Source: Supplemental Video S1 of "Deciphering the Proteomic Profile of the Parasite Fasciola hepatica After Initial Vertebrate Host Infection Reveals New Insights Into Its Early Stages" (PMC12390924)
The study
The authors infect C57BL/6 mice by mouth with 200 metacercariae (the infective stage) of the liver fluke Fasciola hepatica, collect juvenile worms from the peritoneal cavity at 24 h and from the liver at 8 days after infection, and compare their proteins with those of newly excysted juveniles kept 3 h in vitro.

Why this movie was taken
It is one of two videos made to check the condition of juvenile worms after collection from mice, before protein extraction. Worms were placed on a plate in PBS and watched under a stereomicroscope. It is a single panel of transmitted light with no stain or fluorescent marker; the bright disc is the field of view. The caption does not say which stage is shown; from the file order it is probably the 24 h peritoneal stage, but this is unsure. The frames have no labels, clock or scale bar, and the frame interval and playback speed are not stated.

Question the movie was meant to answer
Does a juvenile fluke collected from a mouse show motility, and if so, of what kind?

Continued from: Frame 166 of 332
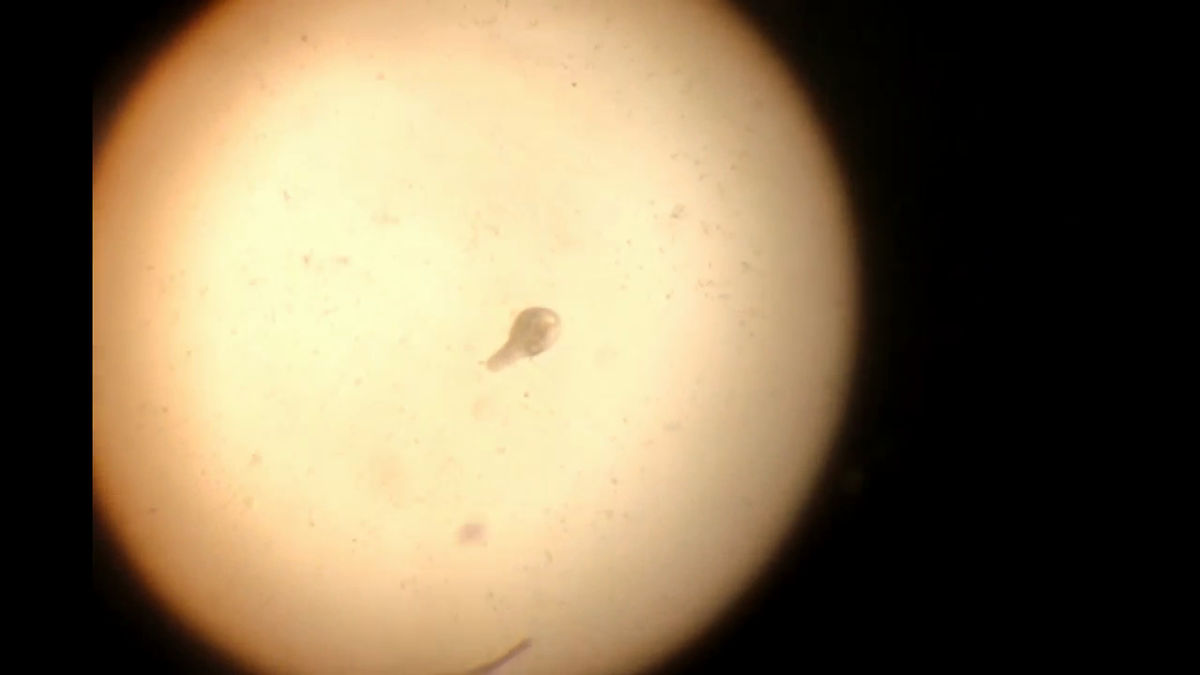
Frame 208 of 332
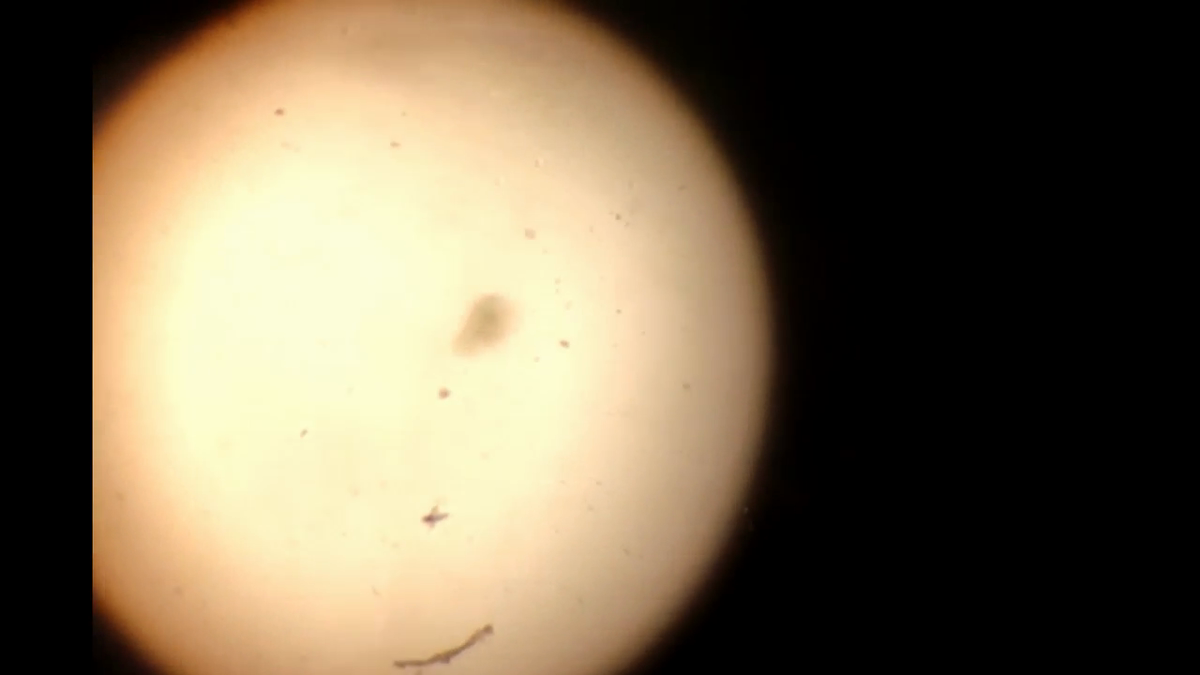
The fluke probably lets its thin neck shorten and refill while the bulb at the other end gives up some of its bulk, so the strong front-to-rear difference fades. The neck is still distinct at first, then thickens into a broad, blunt taper, and most of this happens in the first half of the interval. The worm then holds a stout teardrop, with the step between neck and bulb coming and going slightly. Circular muscle around the neck probably relaxes as longitudinal muscle draws it in, letting parenchyma flow back from the bulb. No full extension is visible.

The worm has gone out of focus early on while another layer of debris sharpens, so blur exaggerates its width and I cannot read its tegument, gut or suckers. The shortening is still real, because the neck tip keeps drawing in toward the bulb, by about 15% of the distance to the bulb's centre, after the blur has become steady. The bulb stays nearly in place, so there is still no crawling. The elongated object at the field edge now looks like a kinked fibre, making my earlier suggestion of a second worm unlikely.

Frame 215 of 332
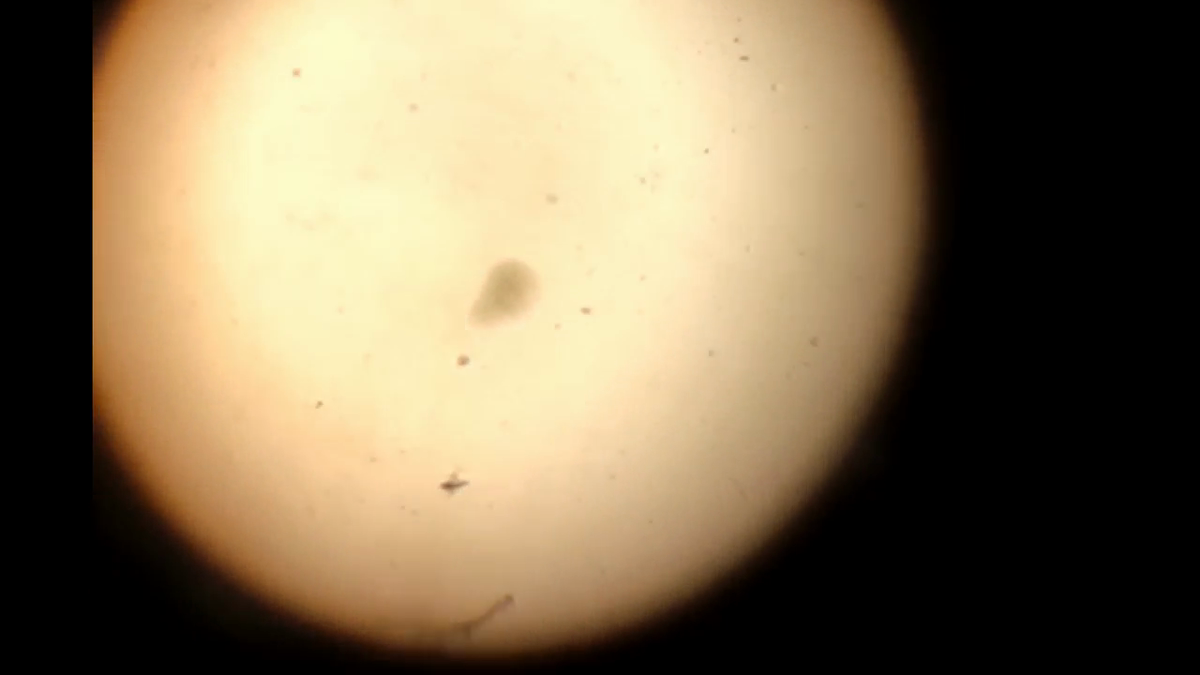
The fluke holds a short, stout teardrop, with no new extension cycle, so longitudinal muscle probably still keeps most of the body drawn in. One end stays a broad, rounded bulb and the former neck a short, blunt taper. The bulb looks slightly fuller and the step into the taper a little clearer, as if some front-to-rear difference in muscle tone remains or is returning. However, the worm is still blurred, so a change this small could come from focus or a slight roll.

The worm and its neighbouring specks shift together by almost the same amount, so the view or plate moved and the fluke did not crawl. Earlier contractions were also held before the body reshaped again, so this quiet spell does not by itself suggest failing muscle or exhausted energy reserves. With the suckers unresolved, I cannot tell whether the fluke is attached or which end is the head.

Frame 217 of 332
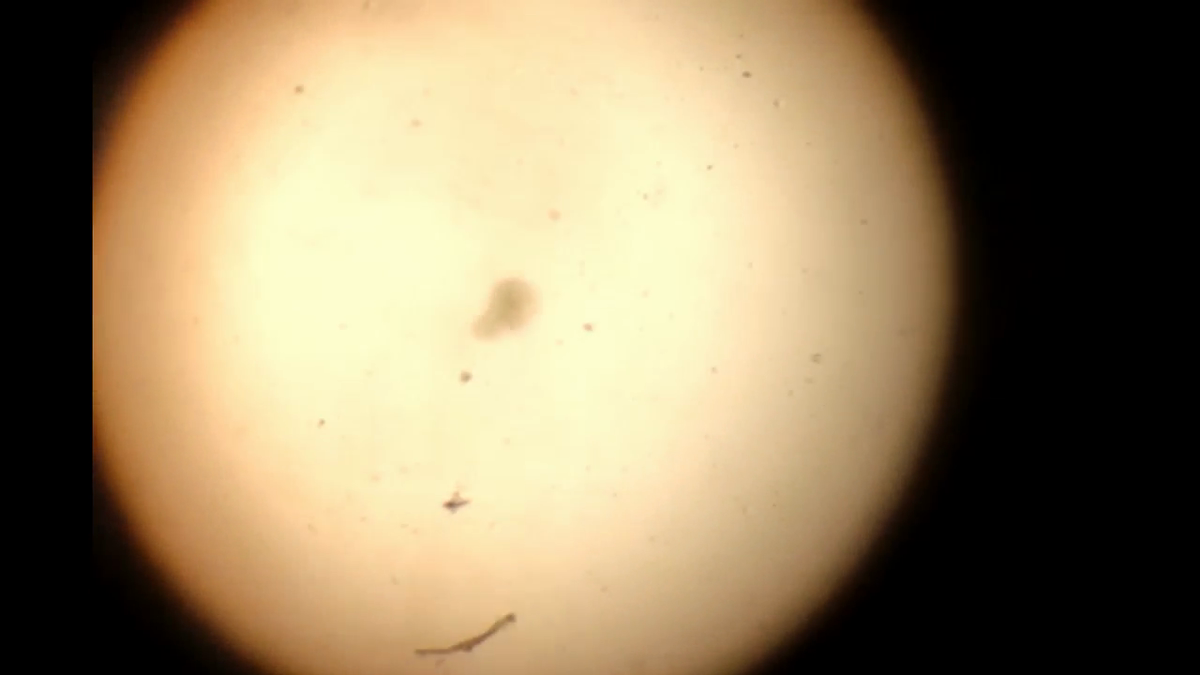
The fluke is probably separating its two body regions again: circular muscle tightens where the bulb meets the former neck, and the stout teardrop becomes a rounded bulb with a short, distinct lobe. The step between them deepens progressively, mostly as a concave notch on the side facing away from the nearest specks, with little change on the opposite side. This supports the earlier hint that the front-to-rear difference in muscle tone was returning.

The neck is not extending yet. Corrected for the common shift of the specks, its tip stays almost in place and the bulb's far edge draws in only slightly, so longitudinal muscle probably still holds the body short while the junction narrows. Because the notch grows on one side only, the lobe may also be starting to bend. The worm is still blurred, so the size of the notch is uncertain, but its one-sided growth is not what a change of focus would give. The fluke again reshapes without crawling, and its suckers and head remain unidentified.

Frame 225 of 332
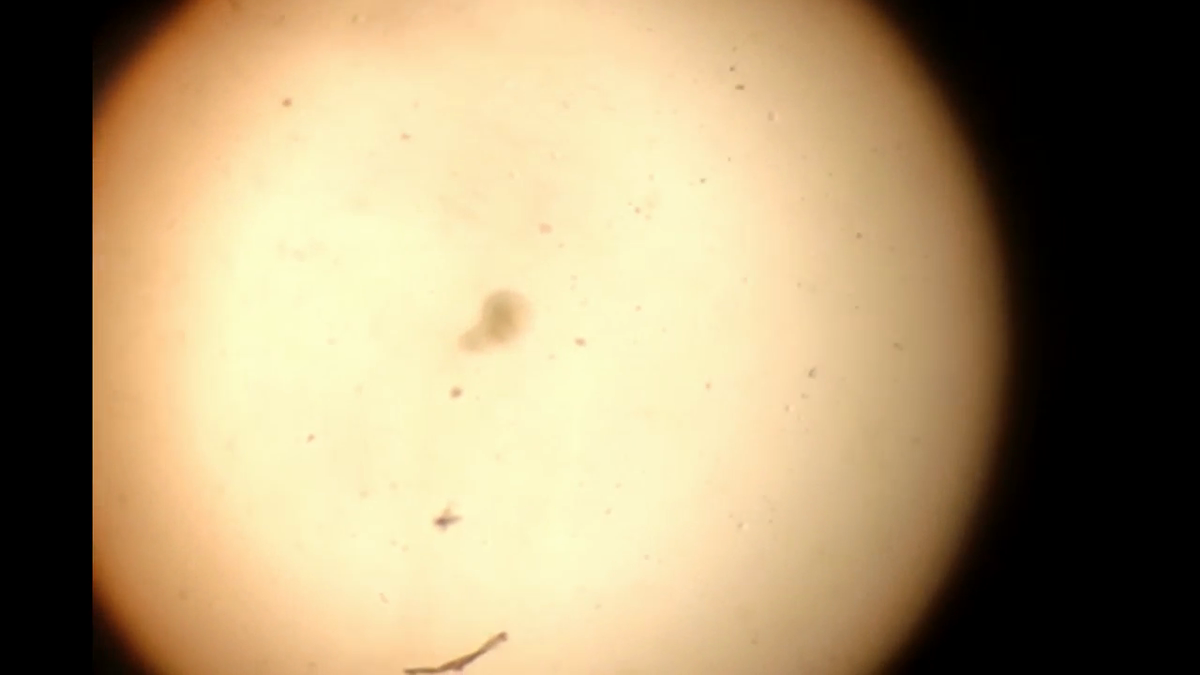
The fluke completes the separation it had begun: the short lobe becomes a narrow, pale neck set off from a rounder bulb. Most of the narrowing happens early, and the shape is then held with little change. Circular muscle probably tightens along the neck and at its junction, squeezing parenchyma into the bulb, where relaxed circular muscle and sustained longitudinal tone would let it round up. The bulb's dense core inside a paler rim fits crowded parenchyma and gut, although residual blur could exaggerate the rim.

Corrected for the common shift of the specks, the bulb stays in place while the neck tip reaches out very slightly and turns a little away from the nearest speck. This is the same front-to-rear pattern seen after the fourth extension, now with a shorter neck in a body only about a tenth shorter, so the fluke can repeat it without a full extension first. The neck may be a probing forebody, but no sucker is resolved and there is no crawling.

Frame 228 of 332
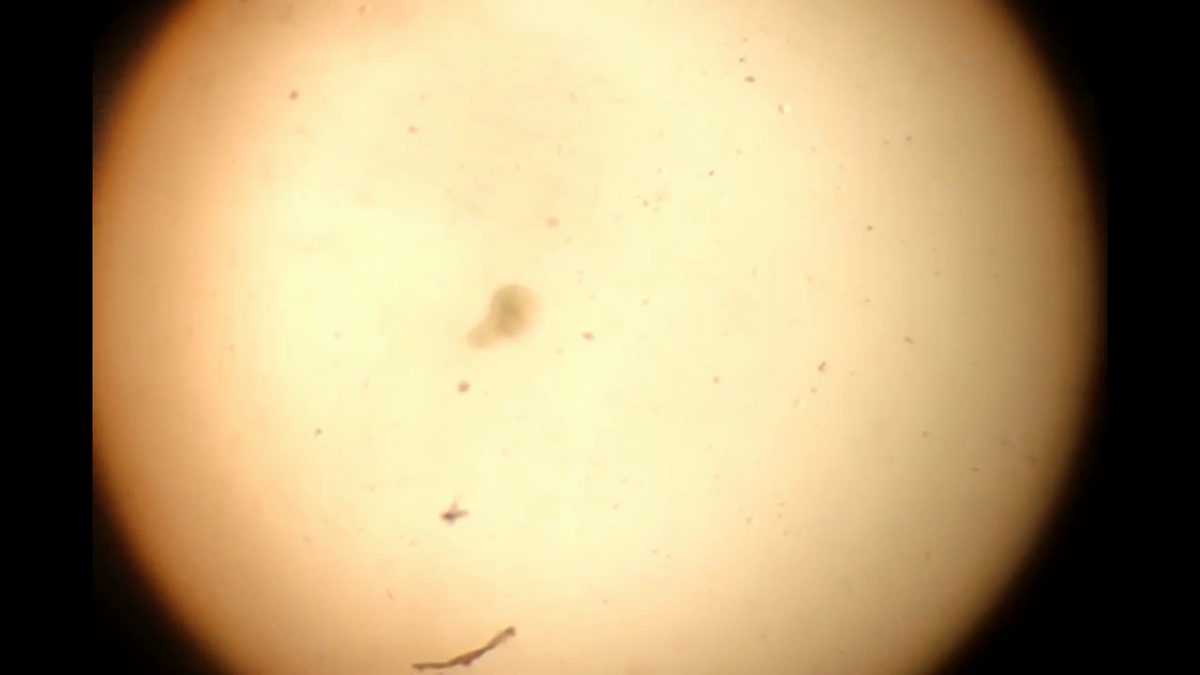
The fluke holds its bulb-and-neck posture with almost no change, so circular muscle probably keeps the neck narrow while longitudinal muscle keeps the bulb short and rounded. The bulb retains its dense core and paler rim. The neck perhaps joins it with a slightly smoother outline, as if tone at the junction were easing, but the worm is still blurred and so small a difference is not secure evidence of muscle action.

The bulb, the neck tip and the neighbouring specks all shift together by nearly the same amount, so the view or plate moved and the fluke neither crawled nor probed further. The hold fits sustained tone between cycles, as in earlier pauses, although so short a still interval cannot separate active holding from passive rest.

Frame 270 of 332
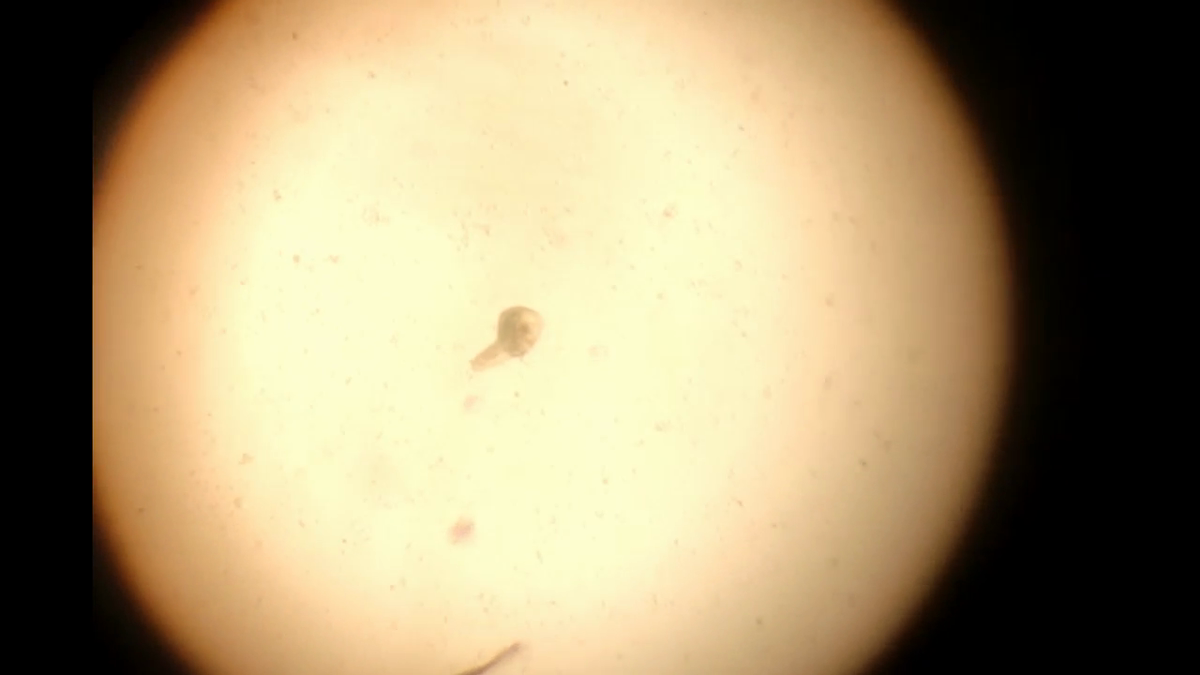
The fluke extends its neck again while its other half stays gathered in a bulb, so the quiet spell was a pause and not failing muscle. The neck first bends slightly sideways, then pushes out toward the nearest speck, becoming longer, paler and more tapered, and mostly holds that reach. Circular muscle probably squeezes the neck as its longitudinal muscle yields, while sustained longitudinal tone keeps the bulb short. Most of the lengthening occurs before the focus changes, so it is not an effect of sharpening.

With the worm back in focus, its outline looks continuous and its bulb contains irregular dark and pale patches, probably gut and parenchyma. The broad pale rim I linked to tissue crowding is largely gone, so it was mostly blur. Corrected for the common shift of the specks, the bulb draws only slightly toward the neck, without clear crawling. This resembles forebody probing, but no sucker is identifiable, so the head remains unassigned.

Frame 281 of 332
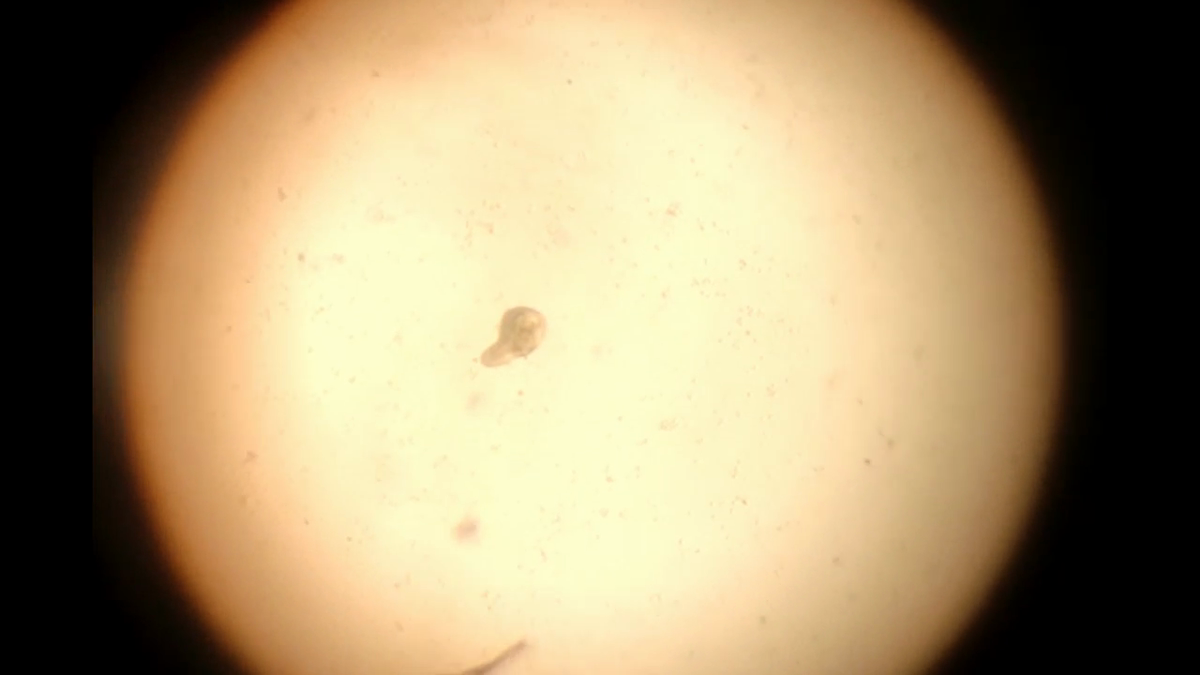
The fluke draws its neck partway back, ending the reach seen in the last note: longitudinal muscle in the neck probably shortens as its circular muscle eases. The tapered tip becomes a short, blunt, rounded lobe, pulling back by roughly a quarter of the neck's projecting length, gradually over most of the interval. Corrected for the small common shift of the specks, the bulb's far edge stays in place, so the neck shortens toward a nearly stationary rear region.

The neck thickens as it shortens, as expected if its tissue keeps nearly constant volume. The bulb remains round, with its dark and pale patches rearranged, perhaps because gut and parenchyma shift inside it, although a slight roll or focus change could contribute. Reach followed by retraction resembles probing and again shows that the regions work independently. The retraction does not pull the bulb forward, so there is still no crawling, and no sucker attachment is visible.

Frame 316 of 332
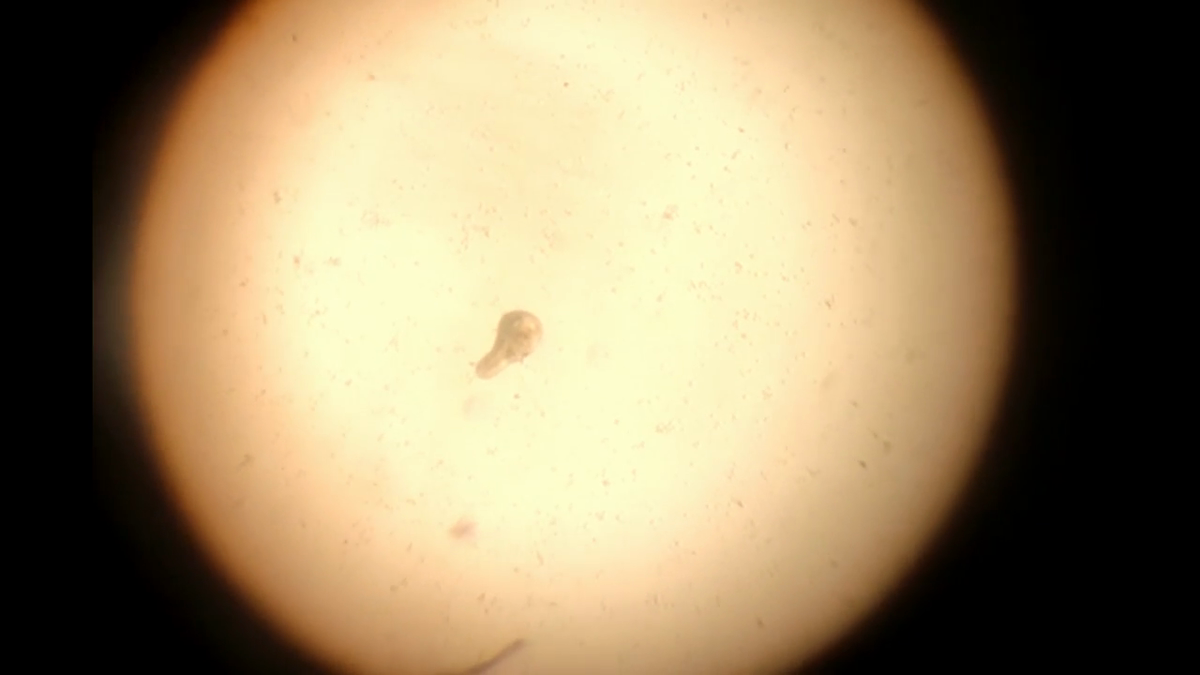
The fluke sweeps its neck from side to side and then lengthens it again, so neuromuscular control now steers the probing region as well as extending it. The neck first swings toward the nearest speck and stays short and blunt. It then swings back the other way as it lengthens, and finally returns toward the speck while keeping its longer, slimmer form. Longitudinal muscle probably tightens on alternate sides to bend the neck, while circular muscle squeezes it longer.

The step between neck and bulb is smoother by the end, giving a club shape, as if circular tone at the junction eased and bulb tissue moved into the neck. A slight roll could contribute to that outline, but not easily to the repeated change of direction. Corrected for the common shift of the specks, the tip ends further out while the bulb's far edge stays in place. The fluke is therefore motile but still not crawling, and no sucker or attachment is visible.

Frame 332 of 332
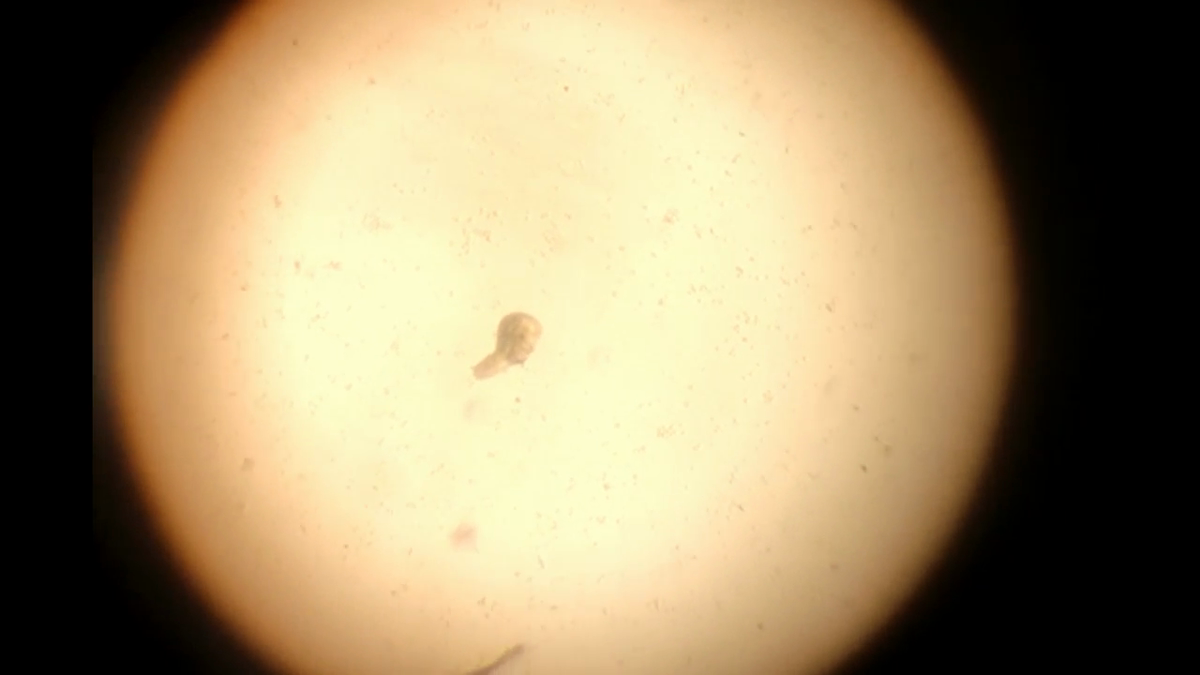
The fluke swings its neck again, sharpening the bend where it meets the bulb, then brings it partly back by the end. Longitudinal muscle probably shortens on one side of the neck, then eases. The step between neck and bulb becomes clearer again as the club shape is lost, so circular tone at the junction has probably returned. Corrected for the small shift of the specks, the bulb stays nearly in place while the neck pivots on it.

The neck tip changes from rounded to squarer, perhaps as muscle reshapes it or an oral sucker turns into view. However, its pointed corner coincides with a speck previously lying beside the neck, so debris could create that shape, and the head remains unassigned.

The movie therefore ends with a live, motile worm that extends, contracts, bends and probes by region, with no clear crawling. Its activity persists to the last frames, supporting its suitability for protein extraction, though movement alone cannot show that its physiology is undisturbed.

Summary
A juvenile *Fasciola* moves by squeezing a nearly constant-volume, cell-filled parenchyma with its muscle. Circular muscle is known to thin and lengthen the body, longitudinal muscle to shorten and widen it, and dorsoventral fibres can flatten it. The frame interval is unstated, so times are frame numbers.

The fluke first reshaped its ends (frames 1-9), then lengthened into a C (by 22) and contracted into a horseshoe before starting to reopen (27-66). Two more extension and contraction cycles followed at uneven intervals (66-117), the first only gently bent at full extension and the second strongly bent. It then stayed compact until it redistributed tissue between its ends (138). After a fourth extension (about 152) it formed a narrow neck and a rounded bulb (166). Peak length fell from one extension to the next, to about 82%, 76% and 74% of the first. The neck was partly lost (208) and formed again (217-225). It then extended (by 270), retracted (281), swung through arcs of about ten degrees while lengthening (316), and pivoted on the bulb (332). Regional muscle control probably explains this shift from whole-body cycles to neck movements. Measured against the specks, the body made no clear net travel: its centre ended within a few percent of its longest length from where it began.

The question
Yes, this juvenile is motile. It shows repeated whole-body extension, contraction and bending (frames 9-152), then regional bulging with neck extension, retraction and sweeping (152-332). Reversals measured against stationary specks rule out drift, and a roll or focus change alone cannot explain them. The kind of movement is contraction on the spot, a normal behaviour of newly excysted juveniles alongside crawling (PMC13722327), with no clear crawling here. No sucker attachment is resolved, and the head is unassigned. Blur limits the evidence from about frame 172 to 265. The companion movie shows a fluke with a dark, branched gut beside what looks like liver, which supports this one being the earlier peritoneal stage without proving it. One worm cannot represent the whole collection, and without a time scale I cannot give rates.

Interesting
First, vigorous cycling produced almost no travel. The suckers may lack grip on this plate in PBS, one may be holding the mid-body in place, or the worm may be searching without attaching. The lack of travel is well supported, but its cause is a guess. Juveniles could be filmed on bare plastic, a collagen gel and mouse peritoneum, with the suckers in focus.

Second, whole-body cycles weakened and gave way to bulb-and-neck movements, with the same end forming the neck each time. This could be forebody probing, a response to cooling or PBS, or fatigue. I am confident of the shift but only weakly inclined to call the neck the forebody. Its mobility, and the pale, mobile neck opposite the gut-filled half of the fluke in the companion movie, favour this. However, the bulb end repeatedly shows a pale notch or rimmed spot that could be an oral sucker or an excretory pore. Higher magnification would settle it, and longer timed recordings in warm medium and PBS would test the causes.

Third, the neck reaches and bends while the bulb stays short, suggesting independent regional motor control. Passive flow of tissue from the bulb may contribute. I am moderately confident. Phalloidin staining could map the muscle layers, and serotonin or other neuroactive drugs could test whether the regions respond separately.

